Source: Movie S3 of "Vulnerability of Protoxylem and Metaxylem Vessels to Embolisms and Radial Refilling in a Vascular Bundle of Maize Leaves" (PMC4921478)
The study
The authors use synchrotron X-ray micro-imaging to look at xylem vessels in vascular bundles of excised maize (Zea mays, wild-type) leaves. The cut leaf is exposed to air for 5 min so that vessels can drain and fill with air (embolism), then the cut end is put back in water for 5 min; this is repeated several times. A bundle has a narrower protoxylem vessel between two wider metaxylem vessels; metaxylem vessels are crossed at intervals by perforation plates.

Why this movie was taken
It shows one bundle during rehydration in the 5th cycle, with metaxylem vessels embolized and the protoxylem vessel already water-filled at the start. Single-panel, label-free phase-contrast X-ray view, about 2-3 mm above the cut; the tint carries no information. Recorded at 5 frames per second, about 62 s in total, played at 4x; clock printed in frames. Scale bar 50 µm. The paper does not say what the black arrowhead marks.

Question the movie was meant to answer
How does the water and air content of the vessels change over time during rehydration, and where along them?

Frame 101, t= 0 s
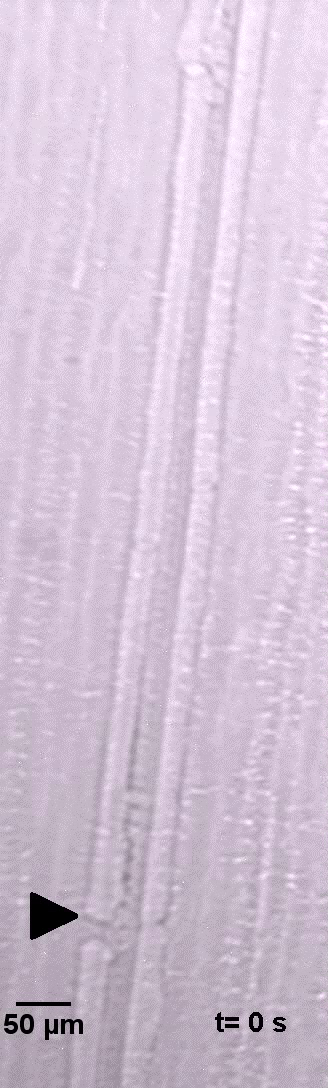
These xylem vessels are the water pipes of a maize leaf bundle: dead, hollow cells joined end to end, with walls stiffened against collapse. In an intact leaf, transpiration pulls water up them under tension. Cutting the leaf in air releases that continuous column, so water drains and air enters, and an air-filled vessel no longer conducts. With the cut end back in water, the experiment asks whether, where and how fast water replaces the gas. Capillarity, inflow from the cut end and water crossing pits from neighbouring cells or the filled protoxylem could all contribute.

At the start, the two wide metaxylem vessels are embolized: each appears as a long, pale band with sharp dark margins, the strong X-ray phase edge expected where gas meets wet wall. The structure crossing the metaxylem near the arrowhead is probably a perforation plate, with a similar one about 0.8 mm further along; these plates narrow the lumen and could hold up an advancing meniscus. Most of the narrower protoxylem gives little contrast, consistent with its stated water filling. Beside each plate, however, a stretch of it carries strong, regular bands, under 20 µm apart. In maize leaves its helical thickenings show as dark lines (PMC4861012), but gas left between them would sharpen such bands, so small gas pockets may remain here.

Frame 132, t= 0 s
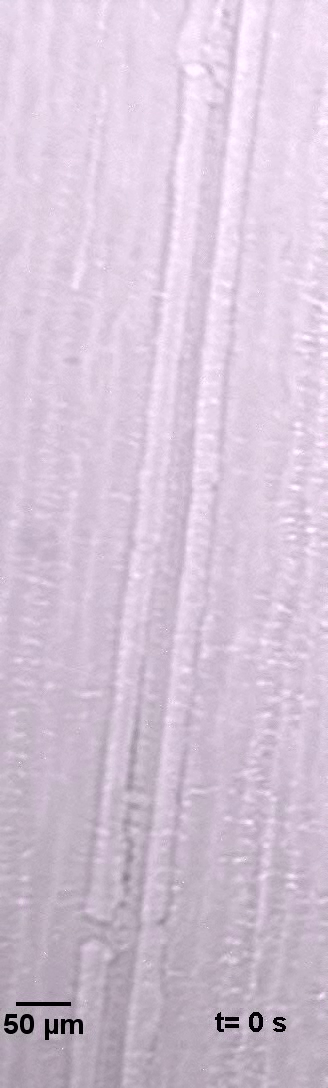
The vessels have not changed, because the clock still reads 0 s: this is a held opening image, so it says nothing about whether refilling is slow or stalled. Both metaxylem vessels keep their strongly contrasted, gas-filled outlines, and the beading in the lower protoxylem is the same.

The hold does show the plate region more clearly. An oblique dark line crosses one metaxylem vessel at the marked level, and just beyond it, toward the cut, the pale lumen resumes with a rounded end. The gas column therefore seems to be interrupted here. The simplest reading is a perforation plate with its thickened rim, perhaps with a little water held against it by capillarity, so the rounded end could be a meniscus. The neighbouring metaxylem has a curved dark edge at about the same level, possibly its own plate. Only movement once the clock runs can separate fixed wall from a water front.

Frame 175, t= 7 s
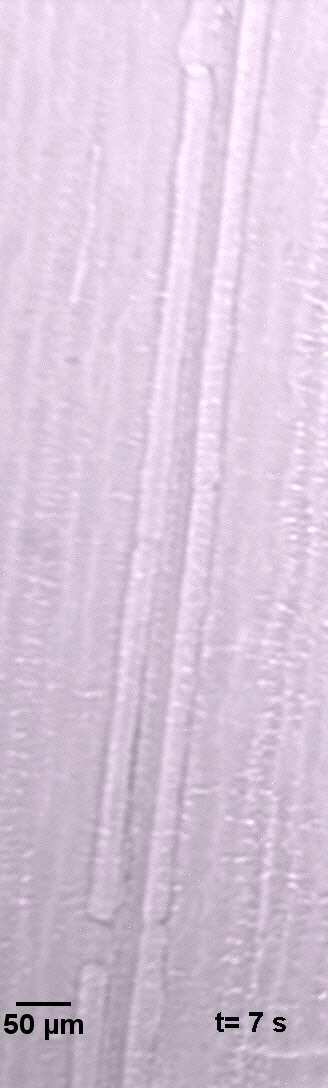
Water is replacing the last gas in the protoxylem, and does so before the metaxylem refills. The banded pocket beside the lower plate clears from its cut-side end upward, roughly 160 µm by 2.0 s. The pocket beside the upper plate starts to withdraw just before 2 s, also from its cut-side end, and has lost about 70 µm by 7 s. Both ends move in steps matching the band spacing, as a meniscus passing helical thickenings would, so this is probably the protoxylem itself, though an adjoining lacuna is possible.

Over the same seconds, water collects in one metaxylem vessel at the lower perforation plate. On the cut side of the plate, its rounded gas end retreats about 22 µm, mostly in the first 3 s, so it is a meniscus, while the plate line and the gas beyond it stay put. Because this gas retreats toward the cut, water is not arriving as a front rising in this vessel; it probably enters sideways near the plate, perhaps through pits from the protoxylem. Midway between the plates, a faint dark band across the same vessel deepens about twofold, perhaps water gathering on the wall. The other metaxylem remains embolized.

A thin gas thread outside the bundle shortens at its far end by nearly 50 µm, while its near end shifts toward the cut, so that gas is being pushed as well as lost.

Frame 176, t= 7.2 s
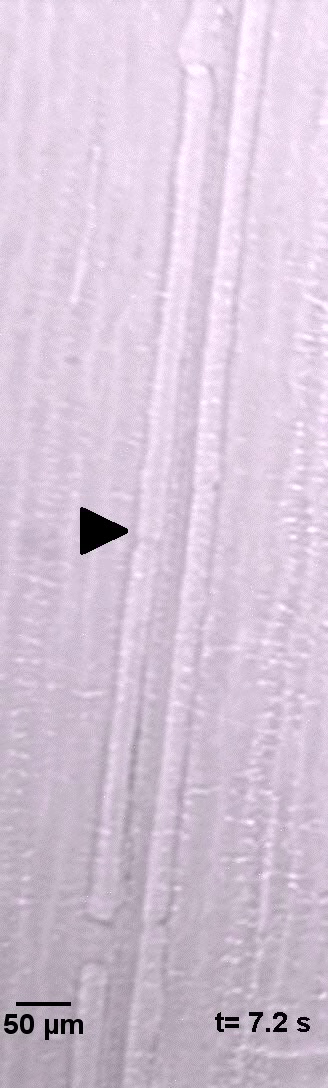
The vessels do not visibly change in these 0.2 s. Both metaxylem vessels remain gas-filled between the plates, and the meniscus on the cut side of the lower plate holds its place, so any refilling is too slow to show over this interval.

The newly added arrowhead draws attention to the middle of one gas-filled metaxylem segment, roughly 350 µm beyond the lower plate, where the dark band has been deepening. Here the vessel's margin has a small step and its pale inner edge is briefly interrupted, features present from the start. A join between two vessel elements could explain the step but not the deepening, so a little water is probably gathering on the wall at such a join. Water entering through pits could collect here without a front arriving from the cut, but no droplet or meniscus can be made out yet. A wall join should stay fixed, whereas a water deposit fed from the side should grow into the lumen.

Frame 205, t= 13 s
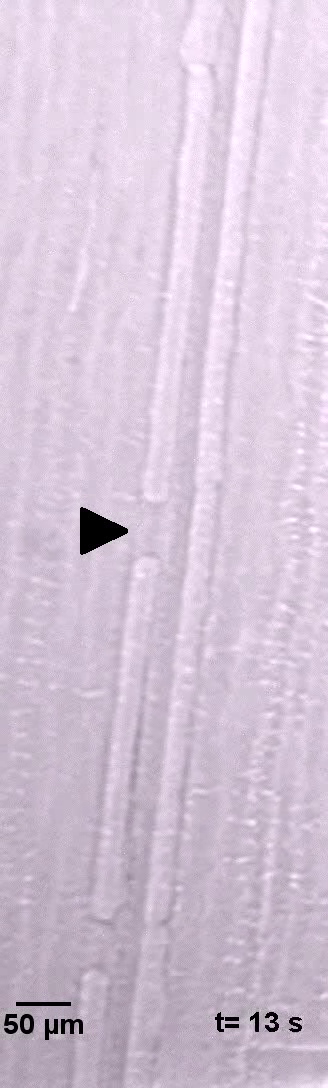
Water has bridged the lumen of one metaxylem vessel midway between its plates, cutting the gas column in two. From about 9 s the gas just beyond the darkened band fades over some 30 µm, yet no clear break is visible until just before 12 s. At 12 s a water plug roughly 20 µm long fills the vessel beside the arrowhead, and by 13 s it is about 50 µm long. Its two menisci retreat in opposite directions, while the far ends of both gas segments stay in place at the plates. A front from the cut would not start here, so water is probably entering through the side wall, likely via pits from the protoxylem or living neighbours. The last gas of the protoxylem pocket by the upper plate has left the view by about 10 s, so a filled protoxylem lies alongside.

The band at 7.2 s therefore probably marked water on the wall, perhaps at a wall join. That film probably thickened until surface tension closed it across the lumen, which would explain a slow fade followed by a sudden break. Where the displaced gas goes is not visible; it could be compressed, dissolve or escape through a plate. Below the lower plate the gas end draws back another 5 µm or so. The other metaxylem stays embolized.

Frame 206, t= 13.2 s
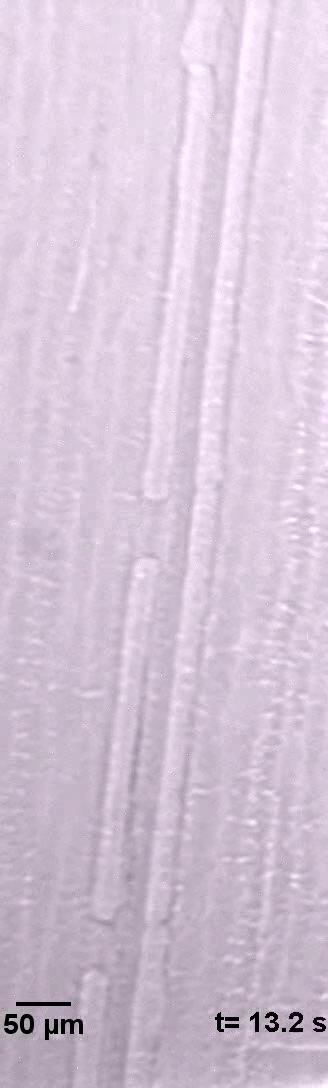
The water plug hardly changes in these 0.2 s: it still spans the metaxylem lumen between two intact menisci. Each gas end may have drawn back by a micrometre or two, away from the plug on both sides. That fits continued growth, but is too close to the limit of detection to give a rate or show whether growth is slowing.

The plug's stability is informative. In a tube this narrow, surface tension should close a water bridge and settle its shape within a small fraction of a second. The lengthening from 12 to 13 s therefore probably reflects continuing water supply. Entry through the side wall remains the likeliest source, though water creeping along the wet vessel walls from elsewhere could also feed it. The gas ends at the lower plate hold their places, and the neighbouring metaxylem stays embolized.

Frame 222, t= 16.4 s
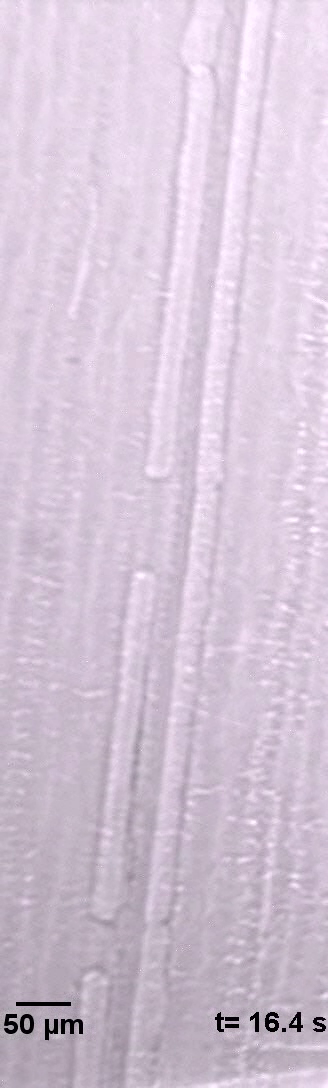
The water plug in the metaxylem keeps growing at both ends, from about 55 to 90 µm in 3.2 s, so this is sustained refilling and not a settled bridge. It averages roughly 10 µm/s, slower than between 12 and 13 s, and adds perhaps 8 pL for a lumen near 18 µm wide.

The two menisci move unevenly. The one nearer the cut retreats about 13 µm, then stops by 15.4 s at a wall spot already visible inside the gas at 13.2 s. The opposite meniscus creeps and tilts, then jumps about 10 µm between 15.8 and 16.4 s. This stick-slip probably reflects wall sculpturing or local differences in wetting.

The gas ends at the plates do not visibly move. Each gas segment shortens by only about 4-5%, so compression alone could accommodate the water added here; escape or dissolution is possible but not shown. If compression dominates, growth should slow. The other metaxylem stays embolized.

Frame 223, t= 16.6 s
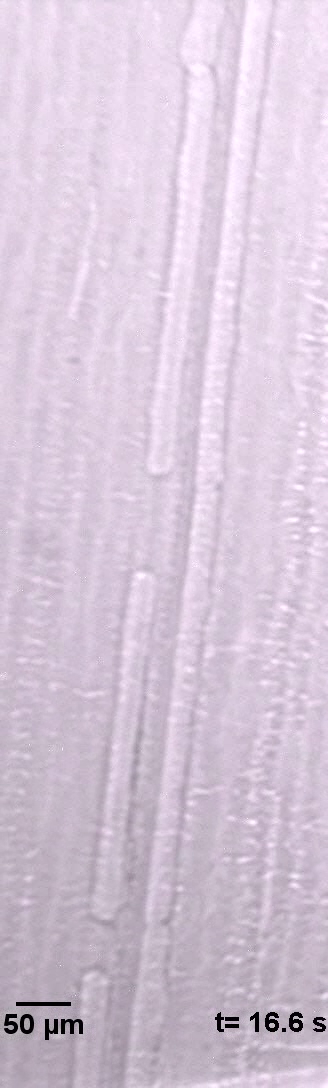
The water plug is still lengthening in the rapid run that began near 16 s, with almost all the change at its meniscus farther from the cut. Over 0.2 s this gas end draws back by about 3 µm, roughly 15 µm/s. Its shape changes too: at 16.4 s a blunt corner of gas still clung to the outer wall, on the side away from the protoxylem, and now that corner has pulled in and the end is rounder and more even. The contact line probably let go of a pinning site there, letting water wet the outer wall and surface tension even out the meniscus, so part of the movement may be reshaping and not new inflow.

The meniscus nearer the cut stays at the wall spot where it stopped before 16 s, which supports local pinning. The interval is too short to show whether compressed gas is slowing growth. The other metaxylem remains embolized.

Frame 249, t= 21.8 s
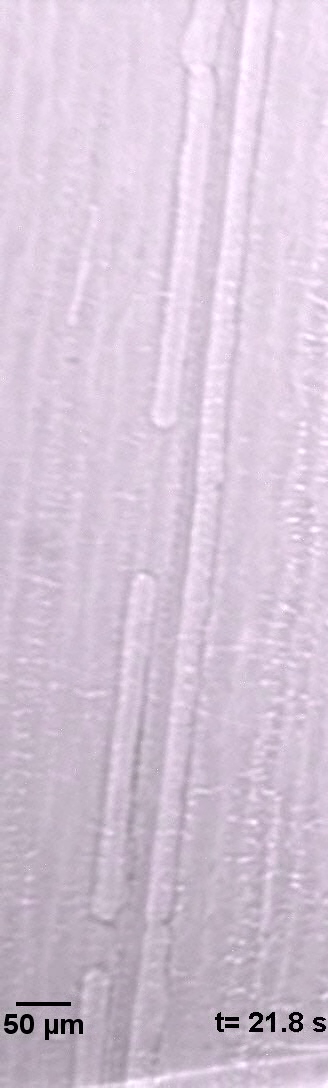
Refilling continues in one direction only: the plug lengthens from about 90 to 135 µm, nearly all at the meniscus farther from the cut. That gas end retreats about 43 µm, while the meniscus nearer the cut stays pinned within a micrometre or two. Water must still be entering the isolated plug, probably through the side wall, and it spreads where the contact line is free to move.

The retreat slows from roughly 15 µm/s to 3-4 µm/s, and the gas end becomes rounder. Slowing fits rising gas pressure, but local wall wetting or a weaker supply could do the same. This gas segment is now about 12% shorter than at 16.6 s. Sealed gas would gain about 14 kPa from that alone, near the roughly 16 kPa capillarity can supply here, so some gas may dissolve or escape past the upper plate; neither is visible.

The other metaxylem remains embolized, and the gas ends at the lower plate do not move.

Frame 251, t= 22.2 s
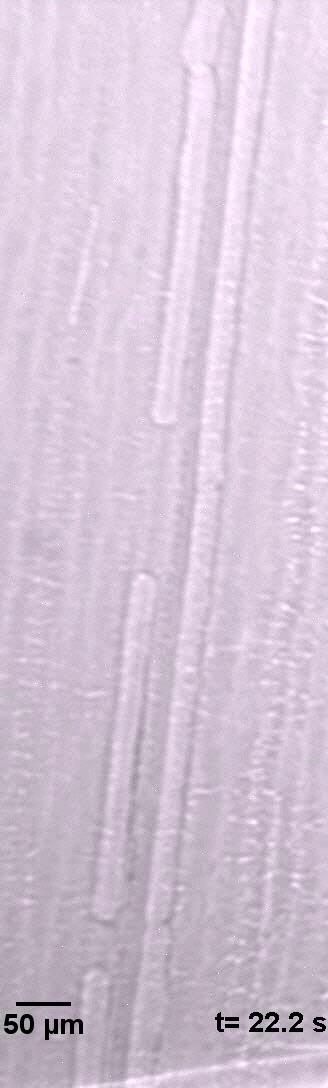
The water plug barely changes in these 0.4 s. The meniscus farther from the cut may draw back by another 1-2 µm. That is about what the recent 3-4 µm/s would predict, but too near the detection limit to show whether inflow is steady or still slowing. This gas end keeps its rounded shape, with no jump like the one before 16.4 s, so any advance of water here is now a slow creep along the wall.

The meniscus nearer the cut stays at its pinning site, about 135 µm away across the water-filled stretch, and its shape is also unchanged. Both gas segments persist, with their ends at the plates in place, so neither sudden gas escape nor rapid collapse of a bubble is occurring. The choice between rising gas pressure, wall wetting and weaker supply remains open. The neighbouring metaxylem stays embolized beside the plug, so refilling is still confined to one vessel.

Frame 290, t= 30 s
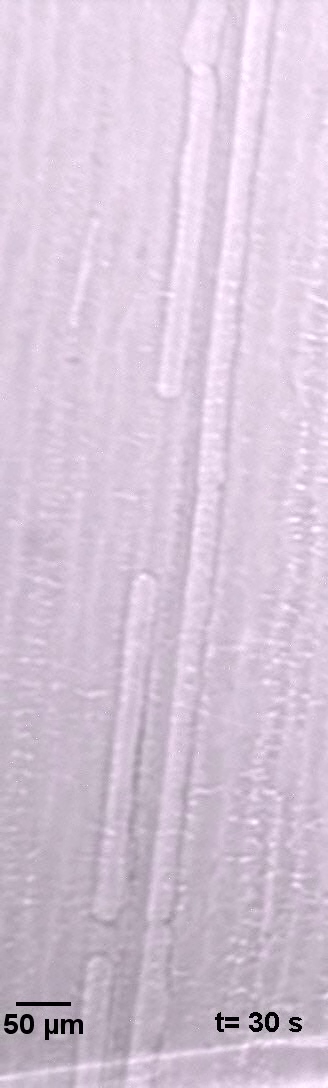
The metaxylem keeps refilling from the isolated water plug, still in one direction. The gas end farther from the cut retreats about 25 µm, lengthening the plug to roughly 160 µm, while the meniscus nearer the cut stays pinned. The retreat is smooth, near 4 µm/s until about 26 s and then closer to 2 µm/s. Since 16.6 s this gas segment has lost nearly a fifth of its length. Sealed at the upper plate, it would have gained about 24 kPa, above the roughly 16 kPa capillarity can supply. Either some gas is dissolving or passing the plate, or the gas beyond the plate shares the compression, since that part of the vessel still looks gas-filled.

On the cut side of the lower plate, the gas end now reverses, advancing about 12 µm toward the plate and shrinking the water pocket collected there. Water rising from the cut may be pushing this gas column ahead of it, or the pocket may be draining through pits; its other end is out of view. A thin line crossing the tissue near the cut-side edge also creeps away from the cut and now lies across this vessel, perhaps a water film on the leaf surface. The other metaxylem stays embolized, and the gas thread outside the bundle shortens slightly at its far end.

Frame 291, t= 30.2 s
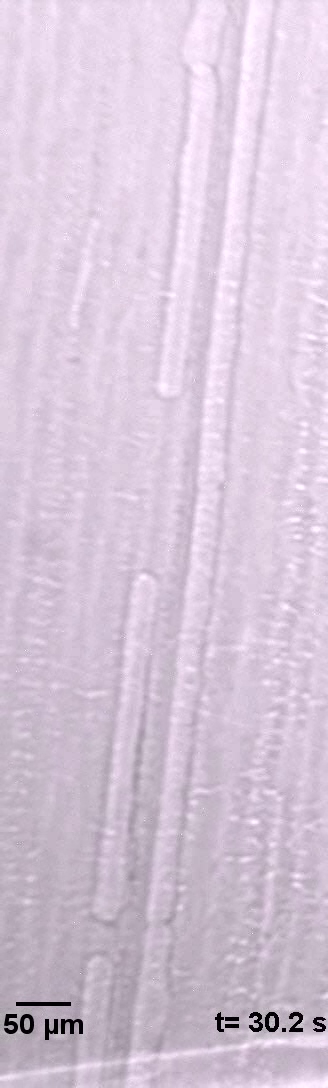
The metaxylem does not visibly change in these 0.2 s. At the recent rate of about 2 µm/s, the gas end farther from the cut would retreat only about 0.4 µm, too little to resolve, so its stillness does not show that refilling has stopped. Both menisci keep their shapes, which rules out a sudden jump or collapse but not slow inflow through the side wall. The meniscus nearer the cut remains pinned, and the neighbouring metaxylem stays embolized along its visible length.

The vessel still looks gas-filled beyond the upper plate, so the space over which compressed gas can spread is unknown. Compression, passage of gas through the plate and dissolution therefore all remain possible.

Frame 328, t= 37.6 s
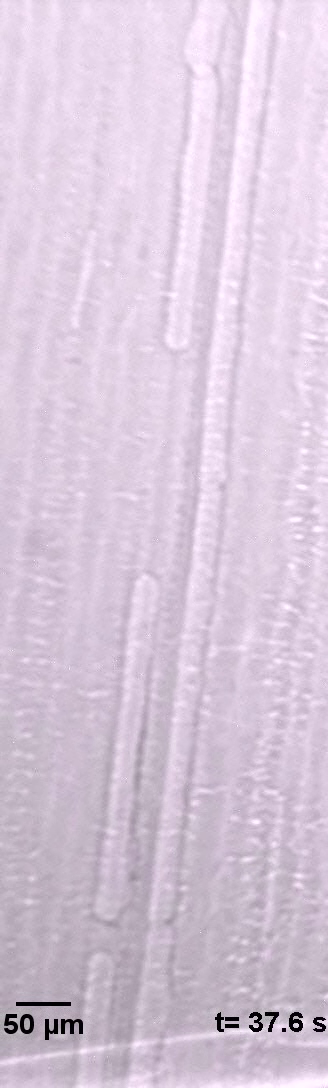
The metaxylem's refilling speeds up again, so earlier slowing did not mean that gas pressure was bringing inflow to a halt. The gas end farther from the cut retreats about 42 µm, lengthening the water plug to roughly 205 µm. It creeps at 2-4 µm/s until 33.8 s, averages about 10 µm/s to 35.2 s, then eases to about 6 µm/s.

Sealed gas at rising pressure should slow the meniscus progressively. Here the contact line more likely crossed a poorly wetting stretch and was then released, although gas passing the upper plate or a stronger supply would also fit. At about 11 pL added, water must still be entering, probably through the side wall.

The meniscus nearer the cut stays pinned, and the gas end below the lower plate moves toward it by only a few micrometres at most. The other metaxylem remains embolized. The gas thread outside the bundle shortens further at its far end, so gas is also being lost there.

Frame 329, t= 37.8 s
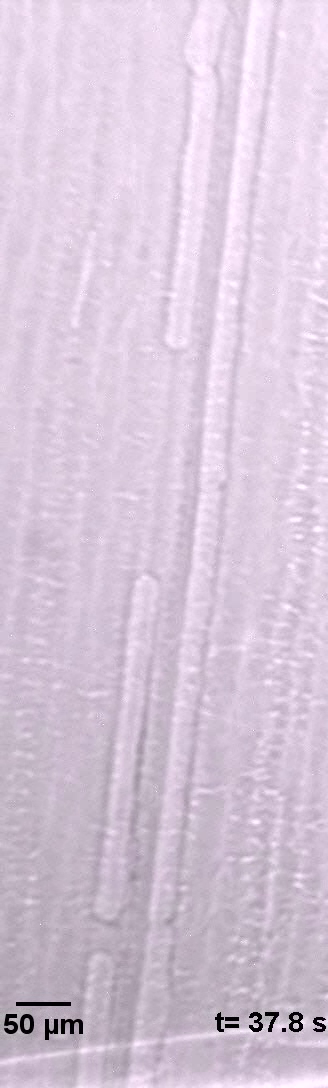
The metaxylem does not visibly change in these 0.2 s. At the recent rate of about 6 µm/s, the gas end farther from the cut would retreat only about 1 µm, too little to resolve, so its stillness does not mean refilling has paused. The water plug still spans roughly 205 µm, and the meniscus nearer the cut keeps its rounded shape at the pinning site.

The gas segment between that meniscus and the lower plate, about 310 µm long, remains continuous, with both margins intact and no second water bridge. Any water entering through its walls has therefore not yet closed the lumen, although a thin film there could go unseen. The neighbouring metaxylem is still embolized alongside, so refilling remains confined to one vessel. Whether gas is compressed, dissolving or passing the upper plate remains unresolved.

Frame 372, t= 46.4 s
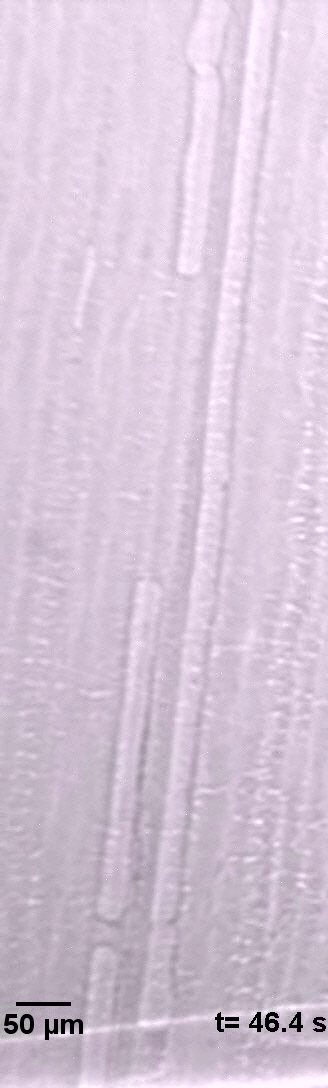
The second metaxylem now begins to refill, from the cut side. At about 41 s a rounded gas end comes into view roughly 130 µm short of this vessel's plate, and it withdraws toward the plate by some 35 µm, at about 5 µm/s until nearly 46 s. By 46.4 s it has drawn level with the thin line creeping across the tissue, which partly hides it. The stretch behind it loses its gas outline, so water is probably rising axially, although a plug formed just out of view could look the same. Beyond its plate this vessel stays embolized.

In the first metaxylem, the plug lengthens from about 205 to 275-280 µm, adding roughly 18 pL. Its far gas end retreats about 66 µm and slows to 4-5 µm/s as it flattens against a short wall feature between about 42 and 45 s, perhaps a join, before moving on. Abrupt steps near 41 and 46 s are shared with the line outside and the drifting tissue, so they probably reflect skipped recording and not release from the wall. The nearer meniscus, long pinned, yields by about 5 µm, and gas below the lower plate advances some 6 µm toward it.

The gas segment up to the upper plate is now about half its length at 16.6 s. Compression of that segment alone would need some 100 kPa, far beyond capillarity, so gas is probably passing the plate, dissolving, or sharing compression with gas beyond.

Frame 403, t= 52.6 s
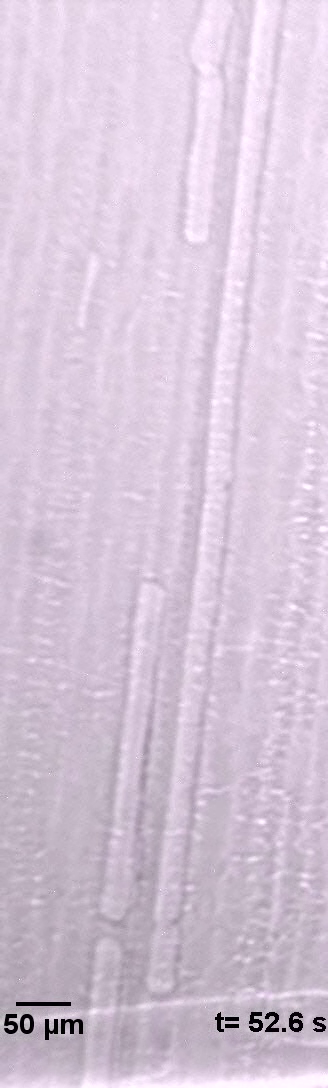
Water keeps rising in the second metaxylem toward its perforation plate. Its gas end withdraws about 30 µm, roughly 5 µm/s, from about 95 to 60 µm short of the plate, and by about 51 s it has moved clear of the thin line that had partly hidden it. The meniscus therefore outruns that line, so the two are not one edge, and no gas is evident behind the meniscus. A front rising axially from the cut remains the likeliest reading, although a plug formed below the view could look the same. Beyond its plate this vessel remains embolized. The two vessels probably fill by different routes.

In the first vessel, the isolated plug lengthens from about 280 to 310 µm. Its far gas end retreats at roughly 6-7 µm/s until 48.4 s, then about 4 µm/s; the nearer meniscus barely yields. Gas below that vessel's lower plate advances another 7 µm or so toward it, which makes a push by water rising from the cut more plausible there too.

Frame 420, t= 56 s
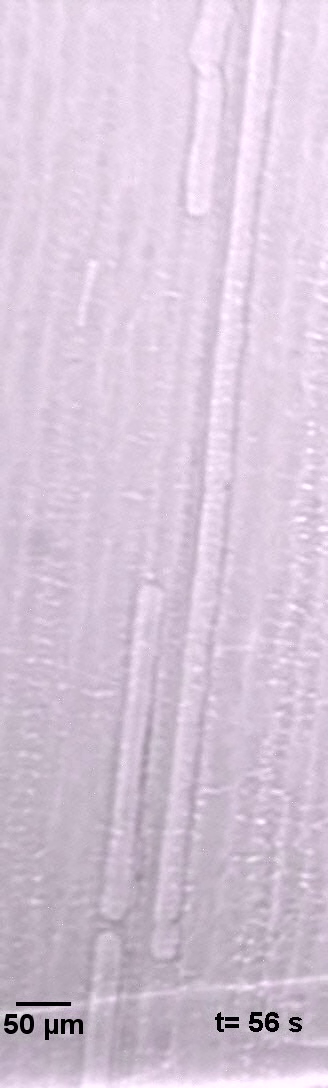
Water keeps rising from the cut side in the second metaxylem. Its gas end retreats about 30 µm, leaving it about 30 µm short of the plate. The average is 8-9 µm/s, but steps near 54 s are shared with the first vessel and the line outside, so they probably reflect skipped recording and the steady pace is nearer 6 µm/s. No gas outline is evident in the roughly 100 µm of vessel behind this meniscus, which favours an axial front, although a long plug supplied below the view remains possible. The gas column still looks continuous through the narrowed plate region, so displaced gas probably passes or compresses across the open perforation. Beyond the plate, this vessel remains embolized.

In the first metaxylem, the isolated plug lengthens from about 310 to 335 µm. Its far gas end retreats some 24 µm, with the same shared steps, so a real speed-up is doubtful; the nearer meniscus yields only a micrometre or two. Gas below its lower plate creeps another 6 µm toward the plate, as a push from rising water would predict. Lateral and axial filling therefore probably proceed side by side. The gas thread outside the bundle keeps shortening at its far end.

